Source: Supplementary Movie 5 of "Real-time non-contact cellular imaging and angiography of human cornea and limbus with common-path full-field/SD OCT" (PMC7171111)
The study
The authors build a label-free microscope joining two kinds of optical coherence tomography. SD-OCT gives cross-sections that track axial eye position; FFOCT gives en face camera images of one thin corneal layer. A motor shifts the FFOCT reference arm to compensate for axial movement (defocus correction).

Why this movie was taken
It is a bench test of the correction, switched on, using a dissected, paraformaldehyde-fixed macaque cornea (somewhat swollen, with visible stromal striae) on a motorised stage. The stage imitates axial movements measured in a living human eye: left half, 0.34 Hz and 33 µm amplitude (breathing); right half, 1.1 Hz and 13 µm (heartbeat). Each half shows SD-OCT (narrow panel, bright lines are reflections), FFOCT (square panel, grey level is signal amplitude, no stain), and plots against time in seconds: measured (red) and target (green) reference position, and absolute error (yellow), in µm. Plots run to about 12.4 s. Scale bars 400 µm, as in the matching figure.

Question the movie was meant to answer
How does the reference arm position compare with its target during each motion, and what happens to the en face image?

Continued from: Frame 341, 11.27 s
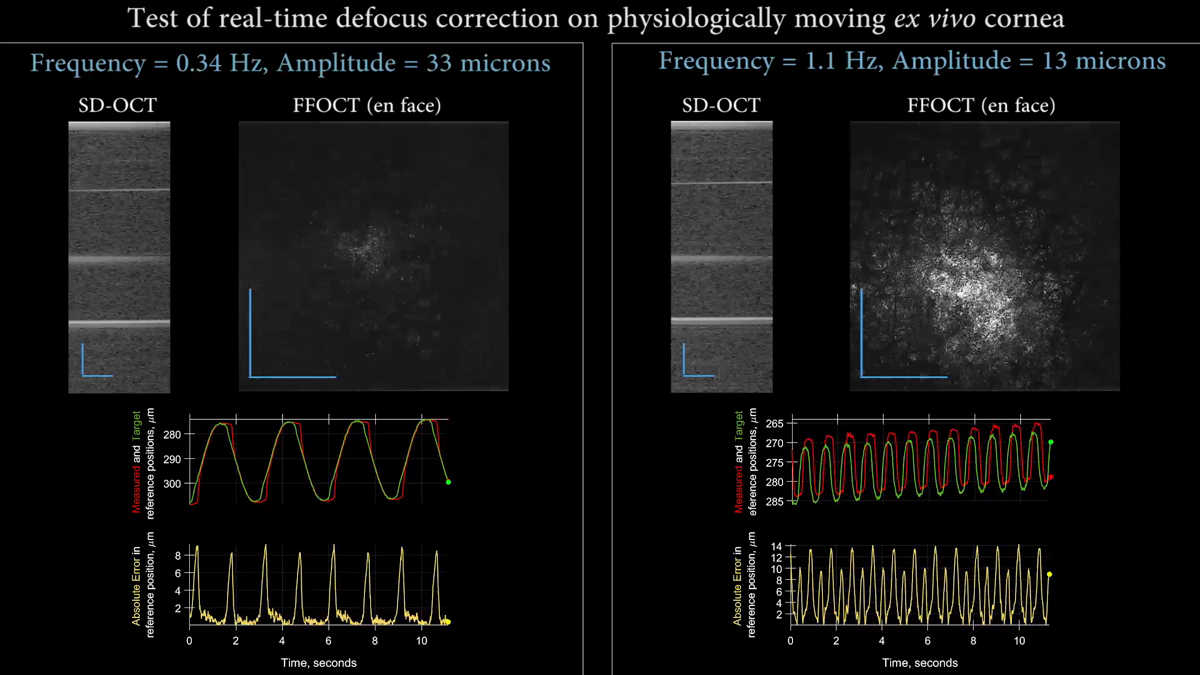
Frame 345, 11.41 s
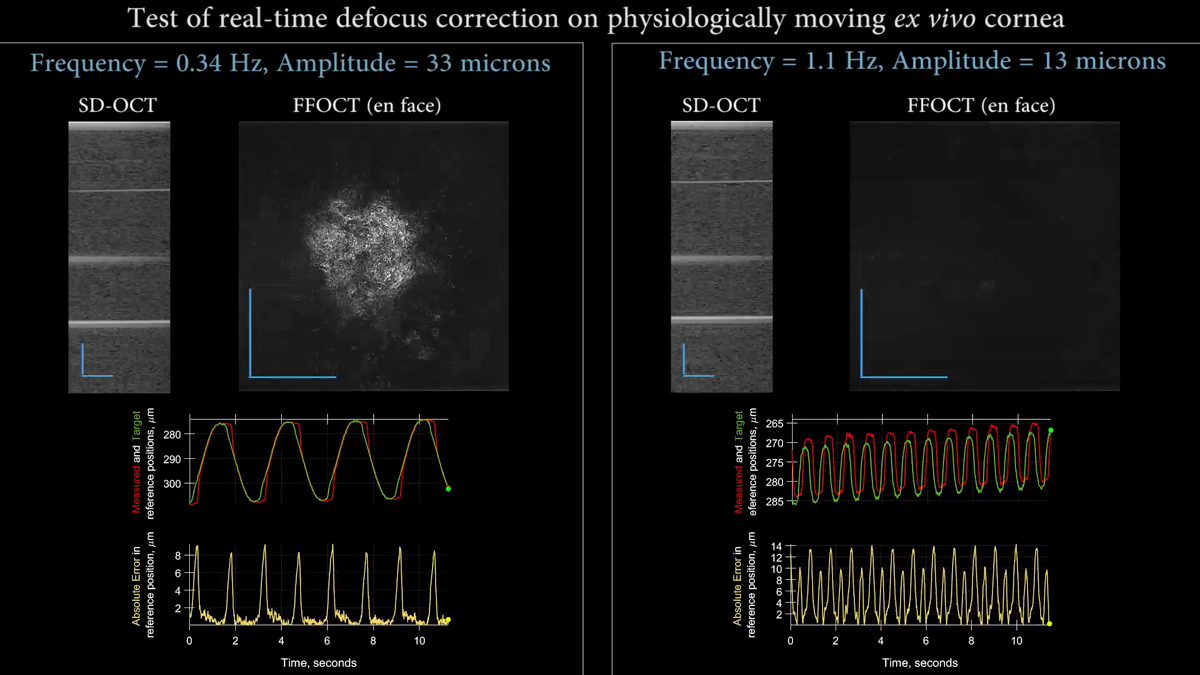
In the heartbeat half, the fixed cornea's probable posterior layer is lost only after the correction catches up. The fine-grained patch first brightens and fills out to about 0.6 by 0.7 mm, ringed by striated stroma, while error is still about 9 µm. The arm then jumps from about 277 to 268 µm in some 0.06 s, cutting error below 0.5 µm, and the next image is nearly blank. The target moves only 1-2 µm meanwhile, so the arm probably removes this layer's signal, by washing out interference or shifting the coherence gate. The patch image stays unchanged throughout the jump, so it is a held camera image; some bright tissue I described as surviving arm travel may have been held likewise.

The breathing section descends further into the posterior surface. Its faint patch grows from 0.25 to about 0.5 mm wide as the arm moves from 299 to 302 µm, with error below 1 µm. Travel near 20 µm/s therefore still permits a bright image.

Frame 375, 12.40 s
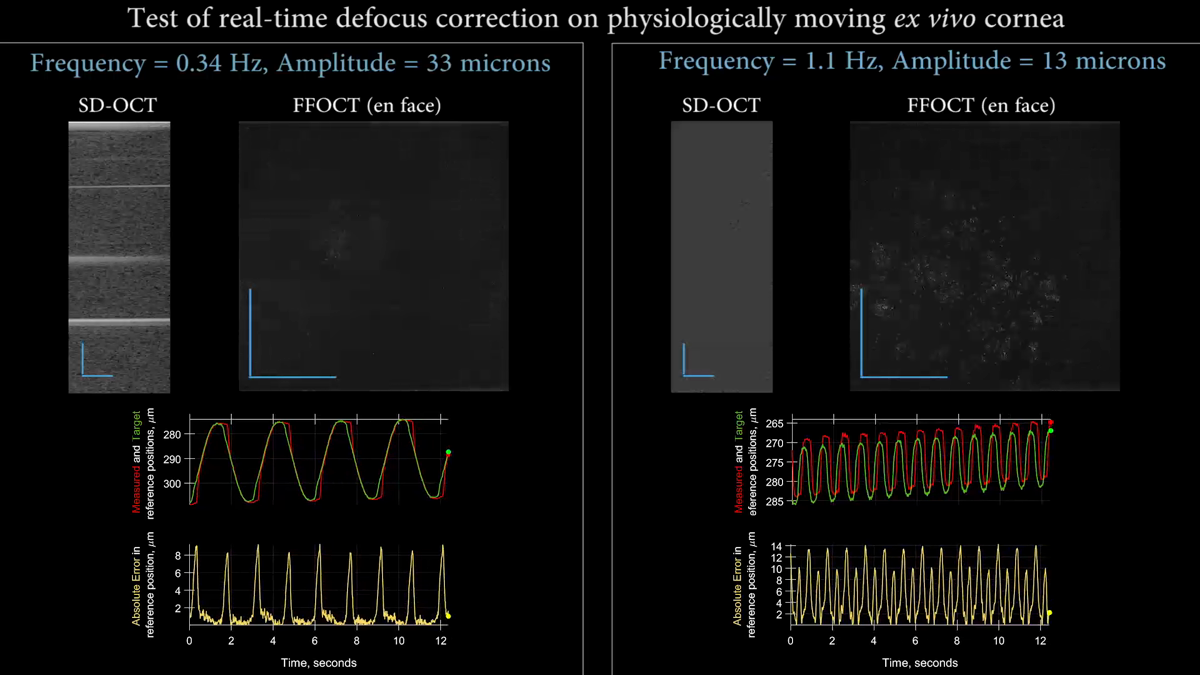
The stage carries the breathing half's fixed cornea to its rearmost section and back. The posterior patch opens through a dim ring into a bright vacuolated ring about 0.95 mm across, matched within about 1 µm near 304-306 µm. That brief dimming, during slow, well-matched travel, again fits chance phase. At the reversal the arm waits near 306 µm and error reaches about 8 µm while the ring fades. A vacuole-filled patch, about 0.7 mm wide, then brightens at roughly 3 µm error, before near-blank at 1.

The heartbeat section shows stroma as error climbs, goes blank around the nearly 14 µm peak and the arm's jump, then shows a fine-grained posterior patch at only about 2 µm error. What this patch shares with earlier ones is not the error but the arm's high position, here about 279 µm. It still lacks clear vacuoles. It is gone with the arm in mid-jump, about 7 µm behind, and faint stroma returns near 265 µm.

Overall, slow motion is followed closely except at reversals, while fast motion is chased late in every half-cycle. Correction keeps the optics aligned between reversals but does not hold one tissue layer or guarantee a bright image.

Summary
The specimen is a fixed, swollen macaque cornea, so its collagen and cells stay still while stage and arm move the imaged section through them.

In the breathing half, posterior tissue forms a vacuolated ring near 308 µm (0 s) and striated stroma fills the field near 276 µm (1.4 s). The ring returns by 3 s, narrows to a filled patch (3.32 s), and the cycle repeats until 12.4 s. A flat section crossing the concave posterior surface explains this; in the study's steady depth scan (Supplementary Movie 4) a similar ring comes after all the stroma and widens to empty space.

In the heartbeat half, stroma and a posterior patch alternate about once per cycle. As in breathing, posterior tissue appears while the arm is at, or has just left, the high end of its travel (279-284 µm). It seems out of step with the target because the arm lags and the images trail the arm by about 0.2 s.

Positions drift lower, by about 4 µm in heartbeat and 1.7 µm in breathing. The heartbeat patch shows clear vacuoles until about 5 s and mostly fine-grained tissue later, as if its section no longer reaches quite as far back.

Both views sometimes go nearly blank. Depth change, arm motion and chance phase between camera frames are candidates; held, sparsely refreshed images prevent separating them.

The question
The movie answers the tracking part clearly. During breathing, the arm usually stays within about 1 µm of target but waits at each reversal, where error reaches 8-9 µm (3.32, 6.83, 12.40 s plots). During heartbeat, it lags by about 0.17 s in every half-cycle and turns about 2 µm below the target at both ends, so error peaks alternate near 10 and 13-14 µm; small errors are often brief crossings.

The image part is answered only partly. Brightness does not follow error simply: stroma is visible at about 13 µm error (0 and 9.05 s), yet breathing is nearly blank at about 1 µm (6.83, 12.40 s). The uncorrected side of Supplementary Movie 4 suggests why: with the arm fixed, stroma stays visible until error reaches roughly 25-35 µm and is lost beyond about 45. Errors of 14 µm are therefore probably tolerable. That control used steady motion, so the benefit during these oscillations is not measured directly.

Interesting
First, rounded dark profiles, mostly 20-40 µm across, lie in the rearmost tissue (0, 3.32, 9.05 s). Vacuoles inside donor endothelial cells measured 2-17 µm (PMC3306076) and human endothelial cells about 22 µm (PMC7187506), so merged vacuoles, swollen or lost cells, or swelling gaps are possible. I am confident they are structural, because they recur, but unsure of their identity. Histology, electron microscopy and ZO-1 staining, compared with a fresh cornea, would test this.

Second, finer-grained tissue surrounds the vacuolated zone (8.59 s), suggesting a layer just in front, perhaps pre-Descemet's stroma or Descemet's membrane. Confidence is moderate for the order, low for the name. A stationary, calibrated depth stack with collagen VIII staining would help.

Third, stromal striae appear narrow and dense close to the posterior tissue and wider further forward (8.26, 9.05, 11.27 s). Striae are known as undulations of continuous lamellae that start at Descemet's membrane and show more clearly as hydration rises (PMC5648881), so their pattern may change with depth. Confidence is low, because focus and phase also change. Stationary stacks before and after controlled dehydration, with second-harmonic collagen imaging, would show how much is native and how much is due to swelling.

